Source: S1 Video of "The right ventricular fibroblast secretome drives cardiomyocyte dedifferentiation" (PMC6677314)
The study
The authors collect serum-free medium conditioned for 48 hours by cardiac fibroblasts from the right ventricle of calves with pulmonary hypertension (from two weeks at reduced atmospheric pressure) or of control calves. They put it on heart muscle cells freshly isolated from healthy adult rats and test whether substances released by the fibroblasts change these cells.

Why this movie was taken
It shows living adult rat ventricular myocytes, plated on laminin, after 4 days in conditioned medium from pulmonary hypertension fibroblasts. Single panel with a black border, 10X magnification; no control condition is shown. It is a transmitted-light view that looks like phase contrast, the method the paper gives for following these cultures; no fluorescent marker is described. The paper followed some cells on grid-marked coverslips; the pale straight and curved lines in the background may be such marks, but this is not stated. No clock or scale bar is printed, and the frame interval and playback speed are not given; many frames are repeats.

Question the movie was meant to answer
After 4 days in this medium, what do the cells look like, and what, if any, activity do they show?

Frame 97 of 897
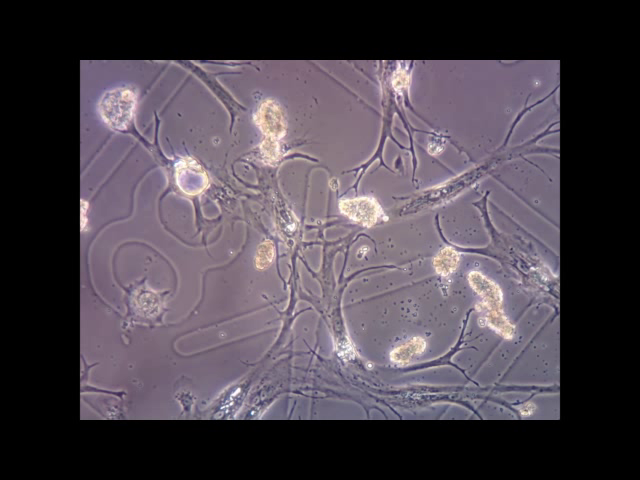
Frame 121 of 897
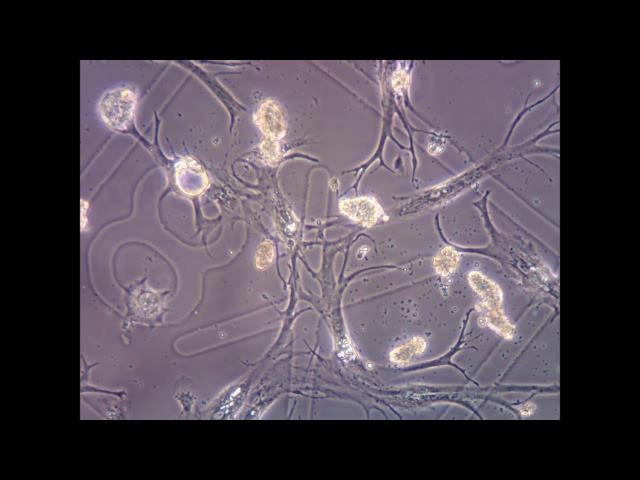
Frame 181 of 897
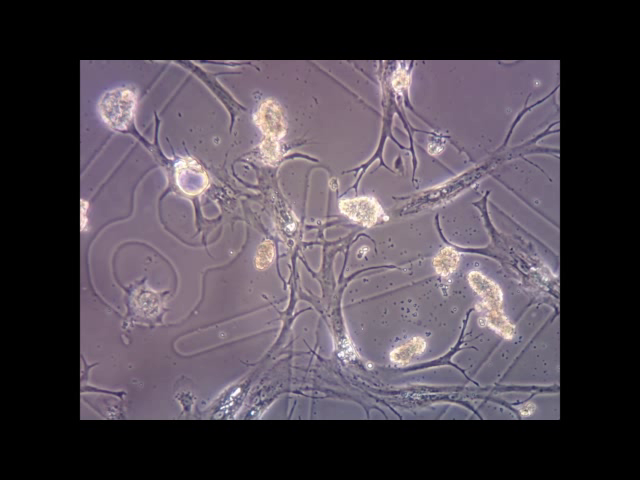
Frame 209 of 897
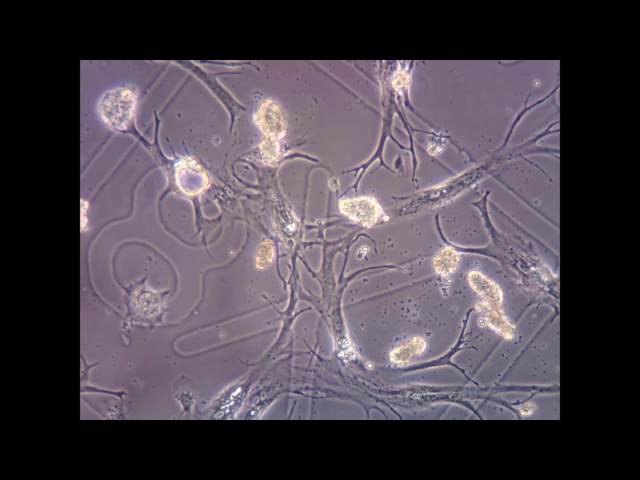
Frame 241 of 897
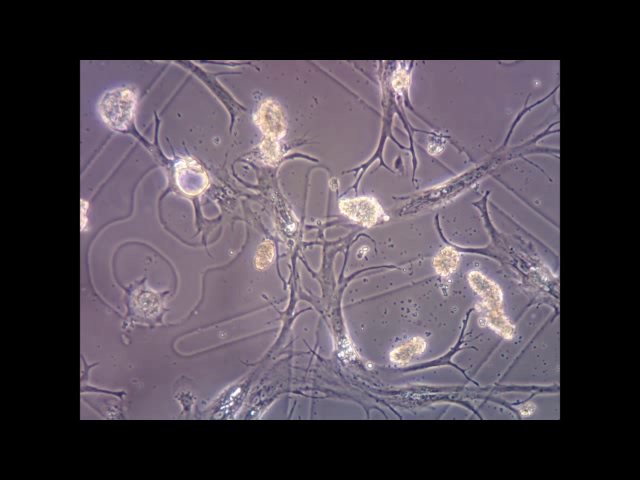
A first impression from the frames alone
Remodelled adult ventricular myocytes beat spontaneously, each on its own clock. Seen: at least nine cells make about sixty brief, reversible contractions, mostly out of step, even where cells touch or overlap. Known: healthy isolated adult ventricular myocytes are normally quiescent unless paced, and no pacing is described. Inference: automaticity arises cell by cell after remodelling, from reduced inward-rectifier current, pacemaker current or leaky calcium stores. No control is shown, so the medium cannot be credited.

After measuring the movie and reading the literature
Reshaped heart cells twitch mostly out of step
In one culture kept for days in fibroblast-conditioned medium, ten areas of reshaped adult rat heart cells twitch with no field-wide common rhythm, although two of seven neighbouring pairs may be linked; the paper already reports the beating but, in the text read, not its timing.

What cannot be settled comes first: there is no control-medium movie, no clock, and no electrical, calcium or coupling measurement, so neither the medium's role nor the mechanism is tested.

Healthy adult ventricular myocytes normally wait for a stimulus (established knowledge). In this one field, spread, branched and granule-packed cells twitch without any described pacing. After removing a periodic compression jump, movement is confined to ten regions, probably nine or ten cells, while several rounded cells and bare substrate are still. The regions give 58 reversible contractions; a single threshold for all regions gives 58-64, against 0 or 1 in six controls. Contents shift by 0.43-1.11 pixels and return, against 0.14-0.17 in controls. The reader's 'about sixty' is right.

There is no field-wide rhythm. Simultaneous activity is no greater than in shuffled traces (p=0.96), whichever region is left out, and the same test detects planted synchrony. No common pulse train fits, even allowing skipped beats (p=0.87). The onsets are spaced as independent trains would be: 15 of 56 stand alone, against 12 expected.

'Each on its own clock' goes too far. Of seven neighbouring pairs, four share no onset, but lower-middle and bottom regions share three of four and three of five, and one touching pair contracts in sequence twice with a 24-28 frame delay. Neither link clearly survives correction for 36 pairs, so patchy coupling or mechanical tugging is possible, not shown.

In the paper's other movie, at day 26 with serum, the tissue beats as one: 99% of strongly moving tiles follow the junction, against 0-1% of still tiles. Coupling may therefore develop later, but these are two cultures that differ in several ways.

The best explanation is spontaneous activity in dedifferentiating myocytes with absent or patchy coupling. Spread cells in this medium carry alpha-actinin at seven days (Fig 3), though individual cells here are unidentified. Loss of inward-rectifier current is known in similar cultures; pacemaker current and calcium leak are equally untested. Atypical beating cardiomyocytes are a rival identity.

The paper already says that the cells beat autonomously. Figs 2, 3, 7 and S1 are stills or expression data and plot no beating. Beating adult rat myocytes have been counted elsewhere, and scattered single-cell rhythms that synchronise in clusters are known. What is left is a timing measurement in one field. Its age is uncertain: the same field appears in Fig 2 as six days. Blinded counts in control media, and calcium imaging of touching pairs at a known frame rate, would decide.

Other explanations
1. Partial coupling between some neighbours: about 50% for at least one pair. For: lowmid-bot shares 3 of 4 onsets, roundN-C130 lag seen twice. Against: neither clearly passes family-wise correction; 4 of 7 pairs share no onset.
2. Pre-existing atypically shaped cardiomyocytes (PMC9313223): about 15%. For: branched, beat after days in culture. Against: described as extremely few in liquid medium; ten regions move here. No lineage tracing.
3. Passive tugging: explains some small signals (roundN during C130's beat) and possibly part of lowmid-bot; cannot make the large isolated events.
4. Field pacing or flow: about 2%. No fit to a common pulse train even with skipped beats (p=0.87); no pacing in the Methods read.
5. Codec artefact: about 1%. Events are cell-confined; controls give 0-1 events.
6. Calcium waves in injured cells: possible, untested; the rounded cells are mostly the still ones.

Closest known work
Nearest: PMC6677314 (source, opened): autonomous beating of these cells; what is left is the timing.
PMC3001457 (opened): counts beating adult rat ventricular myocytes at 7-21 days; more with stem-cell co-culture or its conditioned medium, not with fibroblasts. Same: beating adult rat myocytes under secreted factors. Differs: factor source, serum, no cell-by-cell timing in passages read.
PMC8178324 (opened): dispersed single cardiomyocytes have scattered intervals, clusters synchronise. Differs: mouse primary and hES-derived cells.
PMC2933247 (opened): adult myocytes dedifferentiate, lose IK1; re-formed spheres beat.
PMC9313223 (opened): beating atypical cardiomyocytes, a rival identity.
PMC5161327 (opened): adult rat myocytes spread from day 3; contraction measured only with pacing.
PMC3564808 (opened, a check, no match to my search words; abstract only): fibroblast medium alters Na and K currents in adult rat myocytes.
PMC10760691 (opened): the beating cultured cells are neonatal.
Left as new: only the timing measurement in one field.

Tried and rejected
Raw frame differences (keyframe jumps dominate). Unmerged peak picking double-counted. Topcell-bl coincidence: per-pair p about 0 but r 0.23 below the family-wise median. Center-lowmid lag, p 0.19. Common pulse train rejected. Isolated-onset count (15 of 56) neither supports nor refutes avoidance: it is the chance level. 'Each on its own clock' narrowed to 'no field-wide rhythm' because of lowmid-bot and roundN-C130. First flow script failed, rerun. Real beat rate not estimated.

